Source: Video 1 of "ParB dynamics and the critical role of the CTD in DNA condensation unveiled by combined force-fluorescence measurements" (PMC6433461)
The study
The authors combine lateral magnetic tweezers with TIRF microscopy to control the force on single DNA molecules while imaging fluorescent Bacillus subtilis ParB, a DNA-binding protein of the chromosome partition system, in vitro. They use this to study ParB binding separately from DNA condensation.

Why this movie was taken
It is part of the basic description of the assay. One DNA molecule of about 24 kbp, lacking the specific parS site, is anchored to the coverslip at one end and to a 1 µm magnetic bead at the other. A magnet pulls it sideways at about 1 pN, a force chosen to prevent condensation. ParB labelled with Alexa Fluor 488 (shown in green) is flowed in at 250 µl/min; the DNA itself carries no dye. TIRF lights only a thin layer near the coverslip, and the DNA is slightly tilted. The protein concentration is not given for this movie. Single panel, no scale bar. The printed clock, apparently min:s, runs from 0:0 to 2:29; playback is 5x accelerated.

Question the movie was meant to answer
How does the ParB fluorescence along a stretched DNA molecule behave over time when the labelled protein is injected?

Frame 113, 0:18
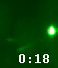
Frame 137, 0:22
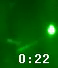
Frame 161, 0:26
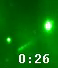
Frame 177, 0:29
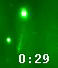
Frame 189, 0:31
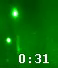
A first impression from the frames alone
A loose ParB-coated DNA collapses onto its fixed end while the pulled DNA next to it stays extended. Frames: the neighbouring streak is present at 0:21–0:22 and is a compact bright spot at its upstream end by 0:25. The earlier notes place the collapse at 0:22–0:23 with at least a threefold gain in signal. The beaded line stays straight in the same solution, and the bead is still almost fully deflected by flow. Established: ParB bridging condenses DNA at low force. Inference: this is an accidental side-by-side control, with the same ParB and the same second but different tension, on DNA that presumably also lacks parS. The neighbour had been coated for several seconds before it collapsed, which suggests that collapse needs a threshold occupancy.

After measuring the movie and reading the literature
Beadless DNA balls up beside a stretched one
As a DNA-bridging bacterial protein washes in, one strand (presumably DNA) with no visible bead shrinks in about a second to a bright dot at its fixed end, while the strand beside it, held by a magnetic bead, stays at full length; this single event matches published experiments on DNA stretched by flow.

What could not be tested comes first. This is one event on one strand, with no uncoated DNA and no bridging-defective ParB under the same flow. None of the five other movies opened repeats it, and none contains a free strand that can be followed before it becomes a spot. The event is seen; its cause is inferred.

Bacillus subtilis ParB bridges DNA, and tension opposes this. The movie holds two strands in the same ParB solution. One is pulled by a magnetic bead. The other has a fixed end and no visible bead and lies along the flow.

The collapse is real. The second strand is visible from about 0:15. Its visible tip is at x=20-21 up to frame 137, then 17, 12 and 11 in frames 139, 141 and 143, about one second. It ends as a spot at the fixed end and stays to the end of the movie. The peak grows about four-fold and the summed signal about 1.8-fold; four control boxes gain far less. The reader's 'threefold' is a peak figure. The beaded strand keeps its length throughout, and its bead does not move between frames 137 and 143; the first swing towards the magnet is at 147. This argues against recoil after a flow drop.

The best explanation is known compaction of flow-stretched DNA by ParB bridging (about 80%). Drag tension vanishes towards a free end. A bright distal blob in 3 of 25 kept frames, well above controls, may be early compaction at the tip. If so, the delay before visible retraction does not show a threshold occupancy; protein was also still rising. Against a simple match, the visible retraction looks faster than the published 0.51 µm/s, at a lower concentration, on my rough length scale. Surface sticking, which the authors invoke for anchor dots, is the main rival and may hold the spot down afterwards. The spot fades while the tether does not, but another fixed spot fades too, so I draw nothing from it.

The source passages read do not mention this strand, but they state that stretch-flow condensation is restricted to the free end, and Fig. 5A contrasts 1 pN with 0.2 pN. PMC4786781 describes the same sequence on bead-free DNA with a mutant control. PMC5831119 says flow could not prevent condensation while lateral tweezers can. What is left as new is only the side-by-side view, n = 1.

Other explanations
1. Non-specific sticking of ParB-DNA to glass at the anchor, the authors' reading of anchor dots. For: the spot is immobile and fades, 6451 to 3645 units, while the beaded tether does not. Against: pulling a whole strand in against flow needs a retracting force. Sticking may follow compaction. As the sole cause about 10%.
2. Elastic recoil from a flow drop, or loss of an unseen bead or second attachment. Against a flow drop: bead unchanged in frames 137-143. Loss of an attachment is not tested, but with flow on it should leave a stretched strand. About 5%.
3. Strand leaving the evanescent field, or a landing particle. Against: progressive tip retraction with a gain in sum beyond four control boxes. About 4%.
4. Splice, clipping or focus artefact. Against: intermediate frames exist and the adjacent strand is unchanged. About 1%.

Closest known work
Nearest: PMC4786781 (opened): singly tethered 20-kb flow-stretched DNA with wild-type B. subtilis Spo0J/ParB; intensity rises, then after a lag the DNA compacts to the tether point; bridging-defective R82A binds but does not compact; tension gradient estimated. Same protein, geometry, order of events and end state. Differs: Cy3-labelled DNA, 100 nM. Left as new: only that a magnet-held strand is in the same field, with n = 1.
PMC5831119 (opened): same method; says flow could not prevent ParB condensation, calls condensation from the DNA end flow-induced, and says lateral tweezers prevent it. This already states both halves of the contrast.
PMC4333373 (opened): cooperative non-specific binding (Hill about 4) and condensation against a low force.
PMC10681803 (opened): abrupt, switch-like condensation at a critical ParB level, but CTP- and parS-dependent.
PMC10626269 (opened): commentary on flow-stretch compaction by ParB.
PMC4052768, Graham 2014: tried, not in the open collection, known here only through citing papers.

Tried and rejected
Slow ParB exchange in the condensed spot, suggested by its fading: dropped. A second faint fixed spot in the same movie fades at least as much, 51 to 14 units, so fading is not special to the collapsed strand.
Flow-drop recoil: bead unmoved during the collapse.
Threefold total gain: about 1.8-fold total, about 4-fold peak.
Background drift as the cause of the gain: four controls, -72 to 576 against 2590.
My first bead centroid was contaminated by other bright pixels including the clock and was replaced in a check. My tether-intensity trace in a check goes negative early and is not used.
Video 7's right-hand streak: faint, stationary, no bead identified, not interpretable. Video 5 fixed spots as re-collapsing strands: no extended state seen.

